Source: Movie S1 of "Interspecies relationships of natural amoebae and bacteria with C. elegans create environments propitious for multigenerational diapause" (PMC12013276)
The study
The authors isolated culturable bacteria (Comamonas, Stenotrophomonas, Chryseobacterium, Rhodococcus) and an amoeba, Tetramitus, from moss and soil in Santiago, Chile. They grow them together as a natural microbial ensemble and study how these microbes and the nematode C. elegans affect one another over the long term.

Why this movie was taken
It is part of the first description of the ensemble growing on agar (NGM) plates. It is a single-panel, greyscale, transmitted-light time-lapse with no fluorescent marker; the paper describes low-magnification imaging of such plates on a dissection microscope. Tetramitus has two forms: immobile cysts and trophozoites, which can move. In a related still image the paper identifies high-contrast irregular structures as large patches of cysts; which objects here correspond to these is not labelled, nor are the bacterial species. The frame interval and total duration are not stated for this movie, and the frames shown carry no clock or scale bar.

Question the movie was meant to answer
What structures does the mixed culture of amoebae and bacteria form on agar, and what, if anything, changes or moves in them over time?

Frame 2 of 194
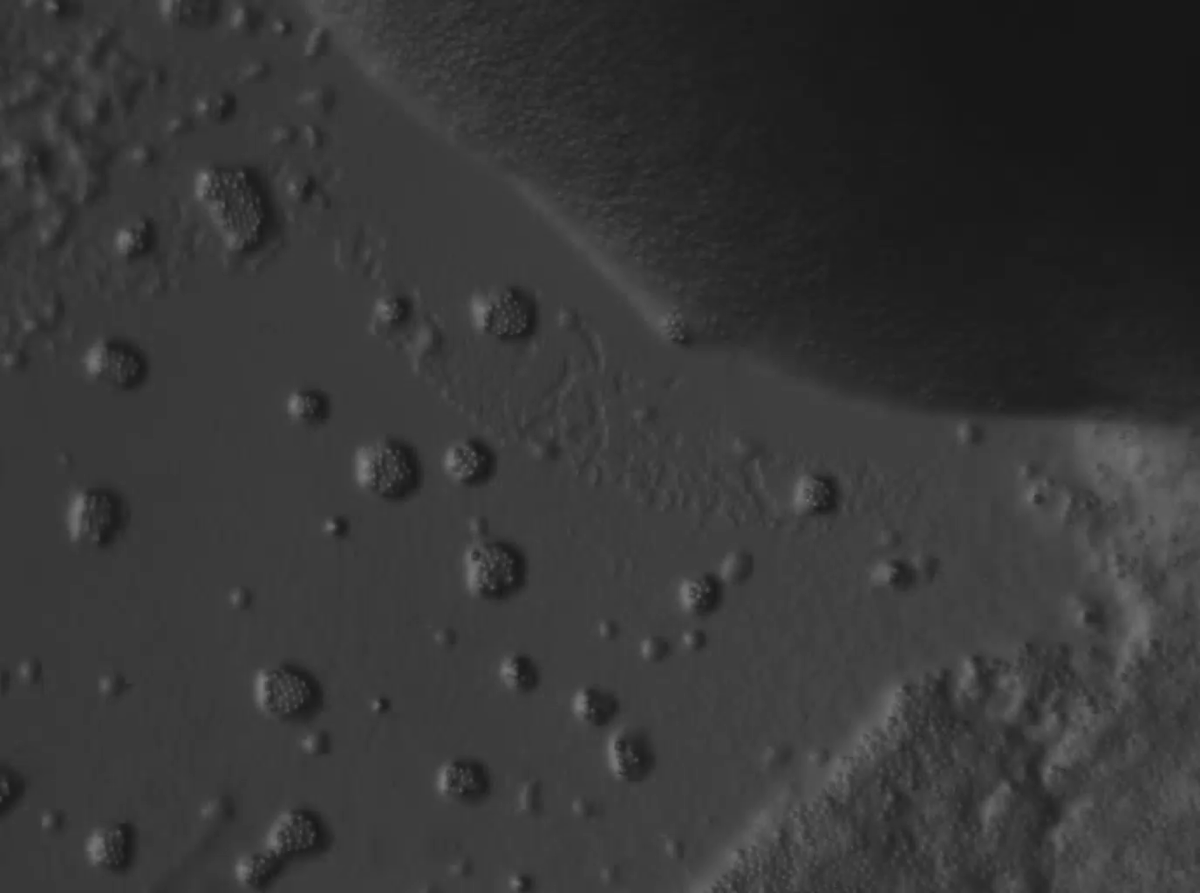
Two kinds of organism share this agar surface: bacteria that grow on the medium's nutrients, and Tetramitus amoebae that live by eating bacteria. In amoebae of this kind, trophozoites crawl by pushing out actin-driven pseudopods and engulf bacteria by phagocytosis, then round up into walled, immobile cysts when food or conditions decline. The movie asks what structures this mixture builds, and which of them move or change as grazing and growth proceed.

The culture is already well established and patchy. A thick mass with a smooth, sharp margin and finely stippled slope is probably a dense bacterial colony, deep enough to block much of the light. Facing it, a rough patch is packed with rounded granules, consistent with crowded amoebae or cysts, perhaps on bacterial growth. On the open agar between them sit many mulberry-like mounds of similar granules; these could be cyst clusters or amoebae gathered on bacterial microcolonies. A thin, wrinkled film with winding marks near the colony may be sparse bacterial growth or remnants of grazing, and the small irregular bodies in the far corner could be trophozoites or microcolonies. A single frame cannot separate living, crawling cells from dormant ones; movement will be the main test.

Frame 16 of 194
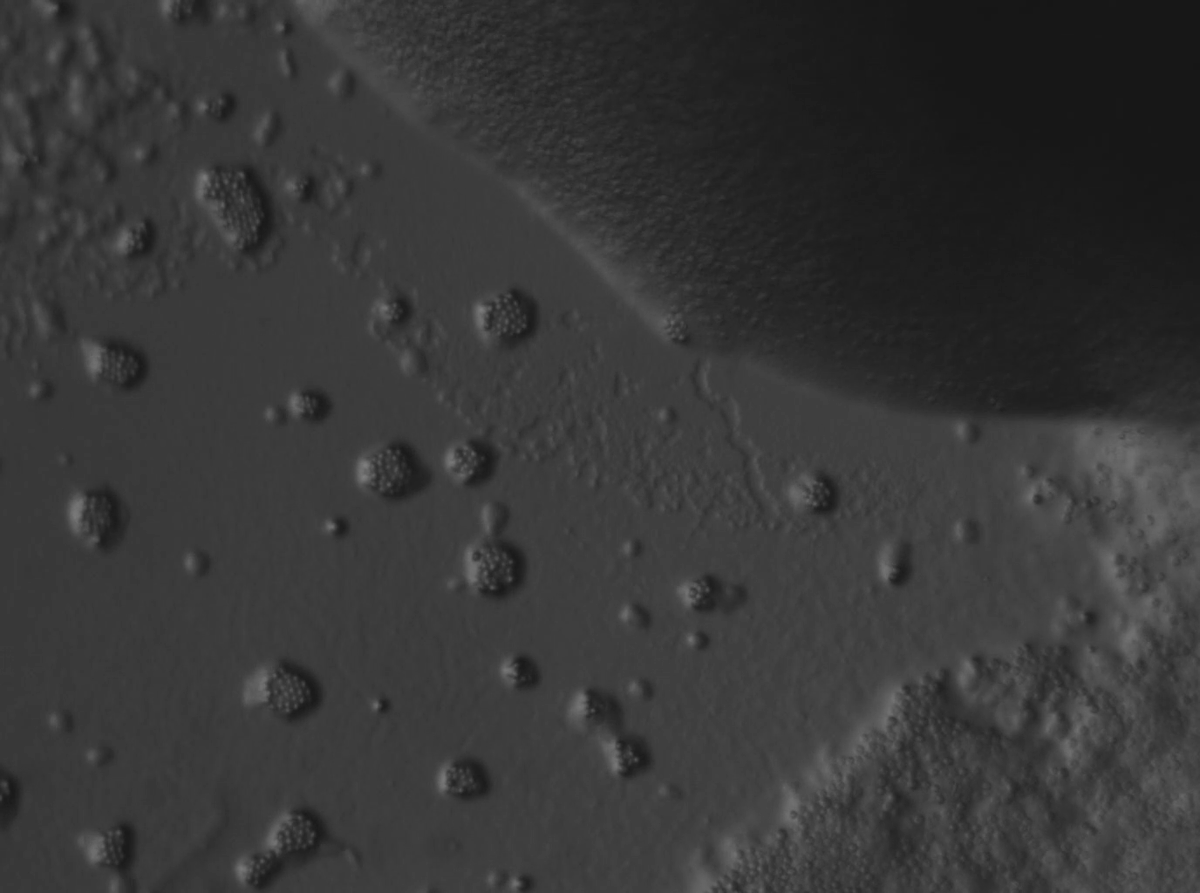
The movement test now separates two populations. Smooth, rounded bodies crawl across the open agar, stretching and changing neighbours, which fits Tetramitus trophozoites. The granule-packed mounds hold their positions and outlines, so they are more likely cyst clusters than gatherings of crawling amoebae, though inert bacterial clumps remain possible. A few tiny compact bodies also stay put and may be isolated cysts. Several mounds gain or lose a smooth bulge, probably from trophozoites probing them or grazing bacteria trapped there.

One trophozoite shows where the winding marks come from. It crawls out of the thin film to the colony edge with a fresh line lengthening directly behind it, then becomes indistinct against the dense bacteria, probably to feed.

The colony's stippled slope is itself restless: its relief is largely replaced within a few frames, while the granules of the mounds and rough patch persist. Trophozoites crowded on the bacteria would do this; in the same study's movie of amoebae spreading over a lawn, smooth, still bacteria turn pebbled and restless once amoebae cover them. Motile bacteria or fluid could contribute. The corner crowd and the smooth lobes in the rough patch also shift, while the patch's granular edge and the colony margin barely move.

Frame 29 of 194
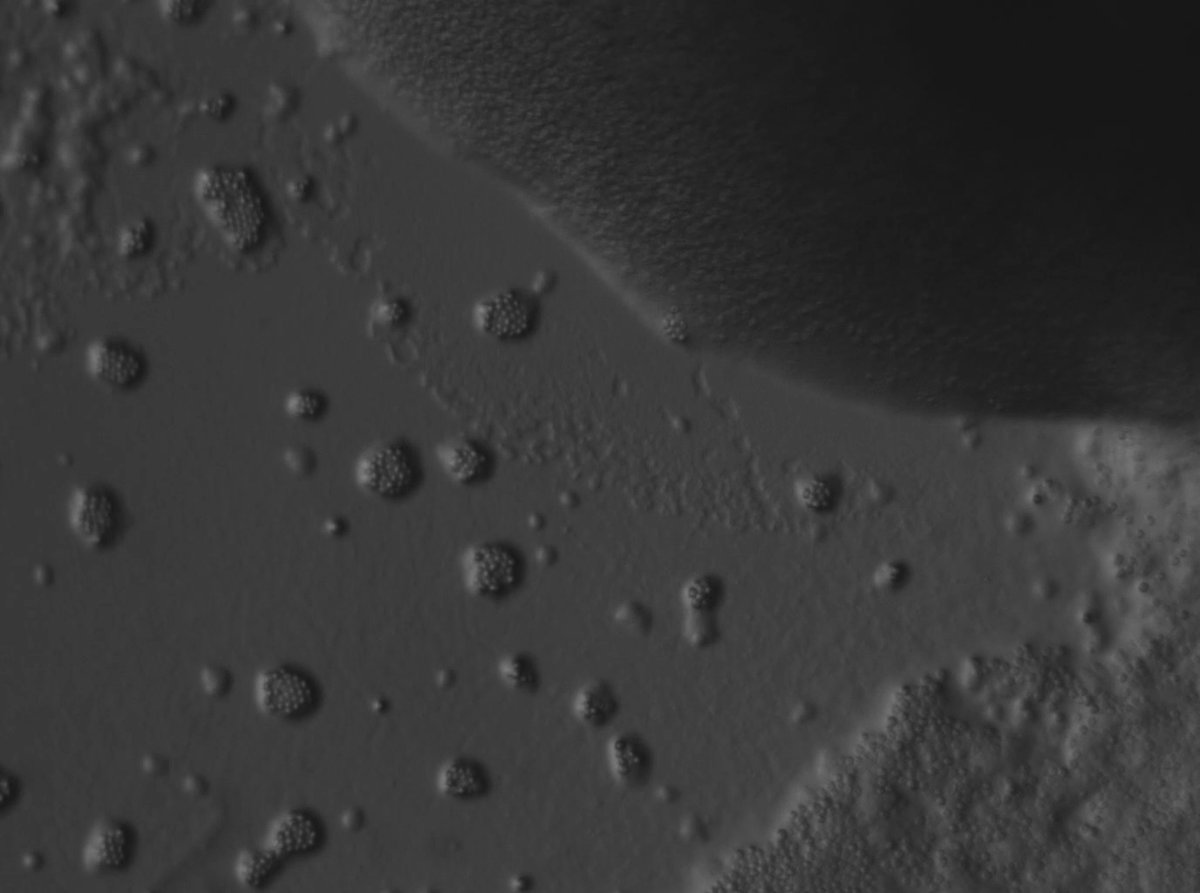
The trophozoites are moving from mound to mound, and their visits are temporary. Beside the rough patch, a smooth cell drew out from a small granular mound, separated and wandered off, and later a smooth body pressed against the same mound again. Another cell rounded a neighbouring mound and then stretched between it and a compact body close by. Each granular core stayed in place, so the smooth bulges belong to visitors. This strengthens the reading of the mounds as cyst clusters; any grazing there is not visible.

One trophozoite may have divided. Having pulled clear of a mound, it crawled as a single rounded cell, narrowed at its waist and within about three frames parted into two smaller cells. No other cell joined it on the way, so binary fission fits, and it would mean that some amoebae are fed and growing. Two cells that had overlapped unseen would look alike. Another crawler has stopped on the open agar, holding its place while still changing shape.

The track drawn to the colony has broken into faint fragments, so such marks relax or are grazed away. Motile bodies in the corner have regrouped. The colony's slope keeps churning, but its margin has advanced by less than a granule's width.

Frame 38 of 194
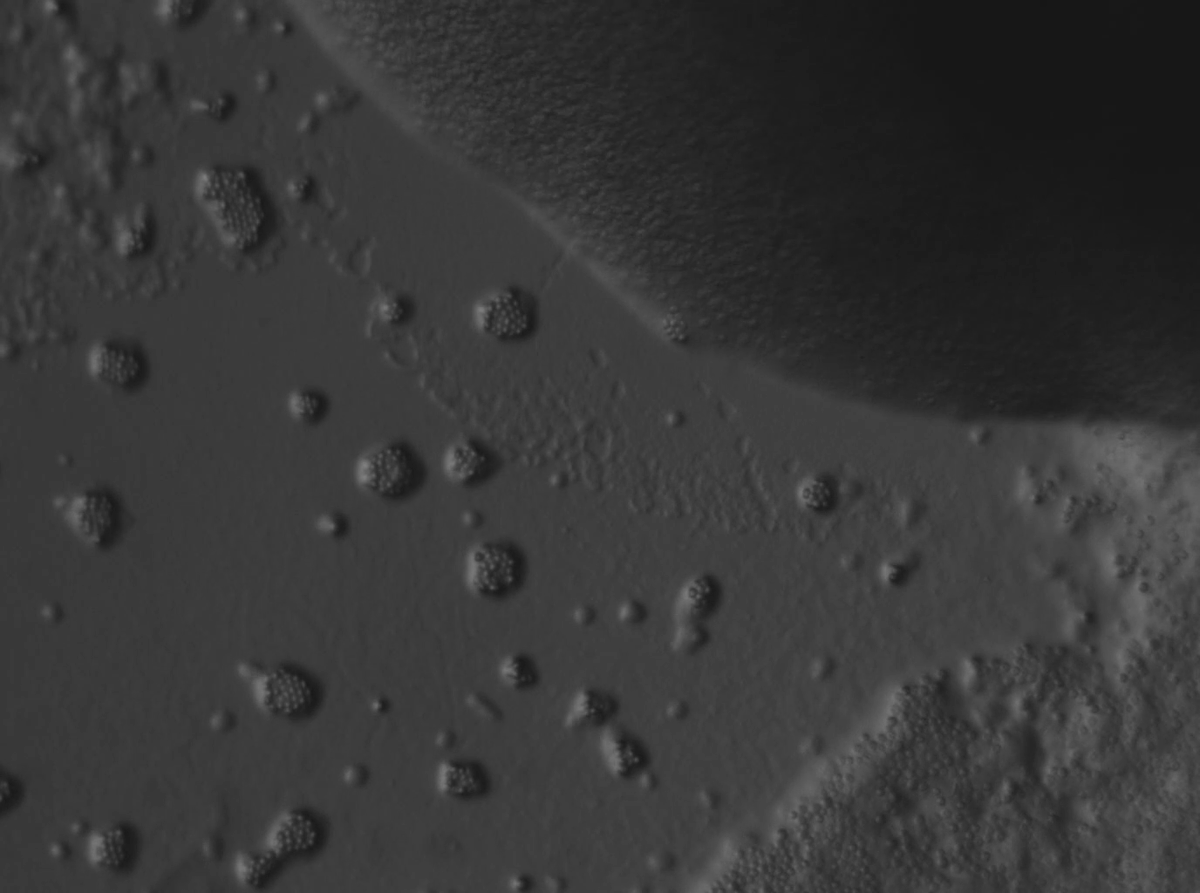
A trophozoite that stopped on the open agar is rounding up. A second cell, which had crawled in from elsewhere and lain over it, slipped off to the neighbouring mound and merged with the visitor there, so this pairing was contact rather than division. The cell left behind drew in its lobes and became a compact, sharply contrasted body that now hardly moves. An encysting amoeba would settle in this way, but a resting trophozoite would look similar. A second slow crawler, between the film and the colony, has also halted. The two smaller cells from the probable division have moved apart, one toward the settled body and the other toward the film.

Near the colony, the cell beside a mound crossed the open agar to the colony margin and is no longer distinct there, leaving a faint line behind it. It probably reached the dense bacteria to feed, and its track, like the earlier one, may be a furrow in a surface film or bacteria carried along.

Other smooth cells now press tapered ends against mounds whose granular cores have stayed put. The colony margin has crept forward only slightly.

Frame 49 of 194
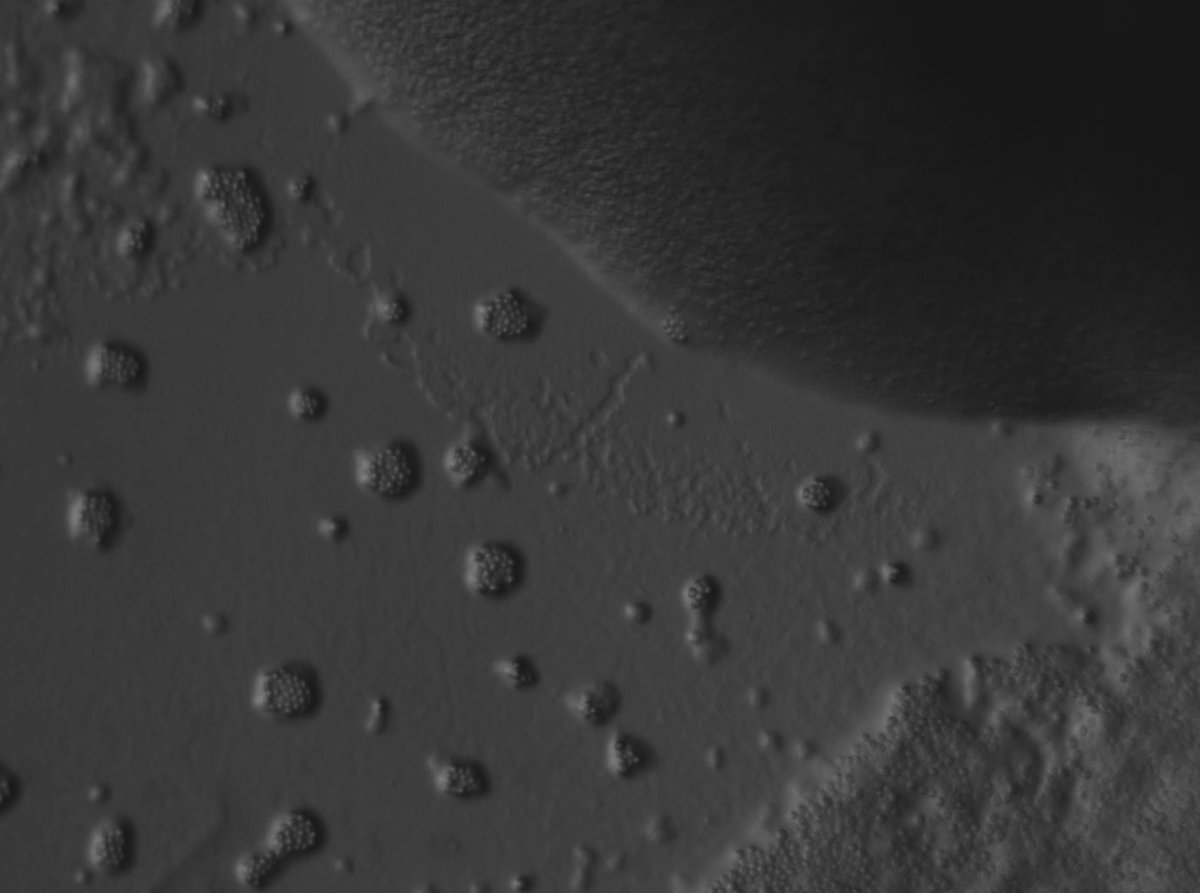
Two trophozoites are now drawing tracks, each with the cell at the tip of its own line. The smooth cell beside the mound nearest the open end of the film moved off toward the colony, and a fresh winding line lies along the path behind it. A second cell emerged from the film and drew a nearly straight line through it; it still sits at the end of that line, short of the colony margin. The amoebae probably make these marks by pushing aside surface fluid or bacteria. The straight track seen earlier at the colony edge has meanwhile faded, so such traces are temporary.

The visits to the granular mounds continue. The cell with a tapered end against the large lower mound left it, and a smooth cell pulled away from a tiny compact body. Elsewhere, a visitor lost contact with a mound and then reattached through a narrow neck. The granular cores have kept their places, as expected of cysts, and the two crawlers that settled earlier remain compact and almost still.

Toward the corner, the colony margin has advanced by roughly one granule's width, so the mass is spreading, far more slowly than single amoebae crawl.

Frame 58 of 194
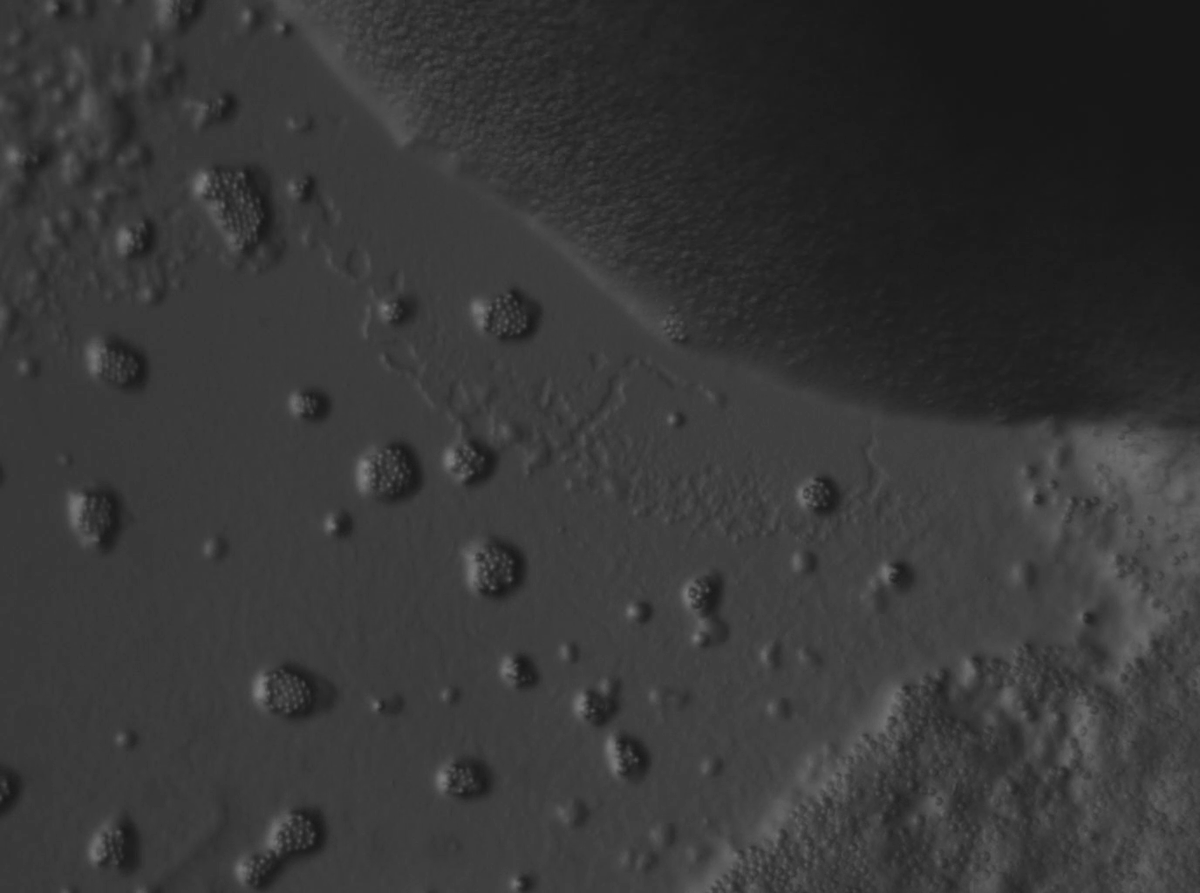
A trophozoite crosses to the bacterial colony with its trail forming behind it, repeating what another did at the start. The cell near the isolated mound between the film and the rough patch crawled quickly to the colony margin, paused as a small bulge, then became indistinct there. It probably entered or climbed onto the dense bacteria to feed, though ingestion cannot be seen. Its line outlasts it and reaches the margin, so the track is a mark in the surface layer rather than part of the cell.

The amoeba that drew the straight line through the film did not go on to the colony. It turned short of the margin and now crawls alongside it, still extending its track, so proximity to dense bacteria does not always draw a cell in.

Around the compact body near the rough patch, traffic runs both ways: one smooth cell moved off, another came into contact, and a third later arrived on the opposite side. The body itself stayed fixed, as cysts would. The necked visitor elsewhere also changed shape and position beside its mound. The cyst-like cores hold steady, while the colony margin toward the corner creeps forward by less than a granule's width.

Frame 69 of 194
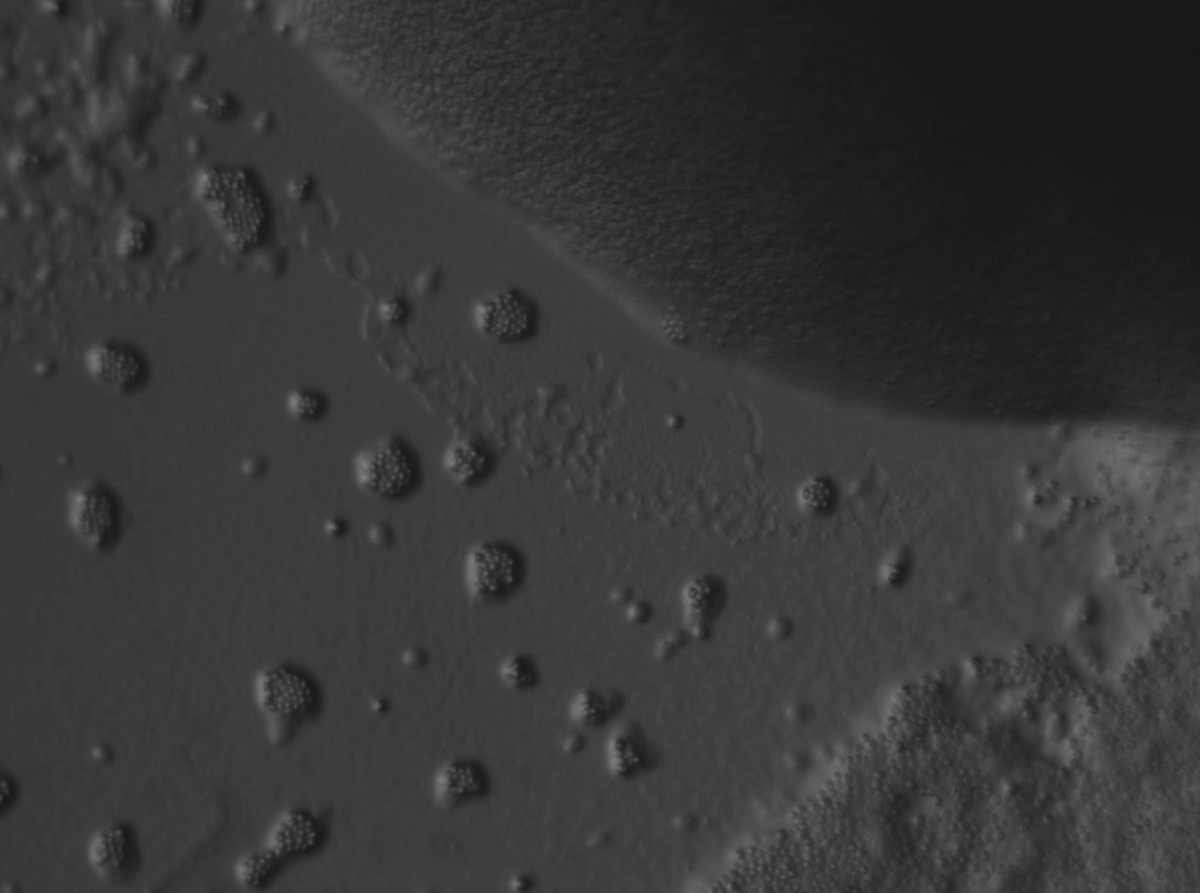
Trophozoites forage in at least two ways here. One crosses open agar on a nearly straight, steady path toward the midfield mounds, while others work slowly over attachment sites. At the large lower mound, the smooth visitor shifts from one flank to the underside as a tapered lobe, leaving the granular core in place, so it probably crawls around the edge searching for trapped bacteria.

Exchange continues at the compact body near the rough patch: a cell approaches and becomes indistinct against it, while a smaller one moves off toward the patch. Nearby, another trophozoite creeps to a granule cluster, then stretches into a band against it.

The amoeba that had skirted the colony keeps drawing its line, then curves away and heads back to the film. The older part of its track fragments as the new end forms, and the track drawn earlier to the colony has faded. Tracks therefore turn over quickly, perhaps as surface fluid relaxes or bacteria redistribute.

A small bulge on the colony rim has flattened, possibly an amoeba entering or leaving, and the rim toward the corner has gained roughly another granule's width.

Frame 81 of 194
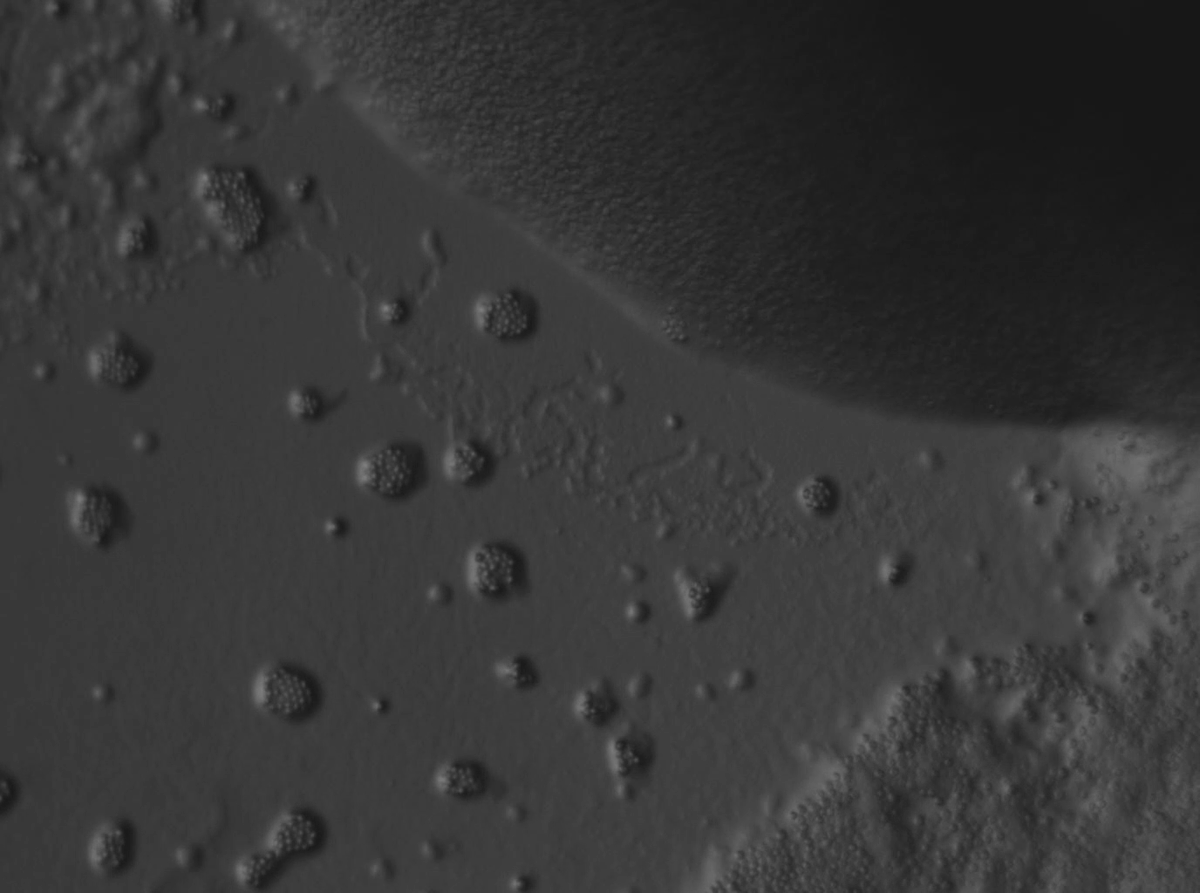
Trophozoites keep leaving and reaching the compact sites, and one of those sites has itself moved. Beyond the film, a compact body that had held its place was drawn about three granule widths to the neighbouring mound as the cell stretched over it pulled back, and the mound became angular. Amoebae can therefore drag such a body, or this one was a resting amoeba rather than a cyst. By contrast, the crawler that had rounded up on the open agar was covered by another cell and uncovered again without moving. In the bay of the rough patch, a smooth mass that had lain over a compact granule moved off, leaving the granule where it was. The lower large mound lost its tapered visitor and is round again.

The straight-moving cell reached a small midfield mound, spread around it and is now drawing out on the far side as a thin tail. Another creeps from near the film toward the colony with a winding line behind it.

In the corner, loose bodies have given way to a rounded, wrinkled patch, possibly amoebae gathering on bacteria. The colony rim is scalloped there and has advanced by about a granule's width, perhaps from bacterial spreading or from amoebae massing at the edge.

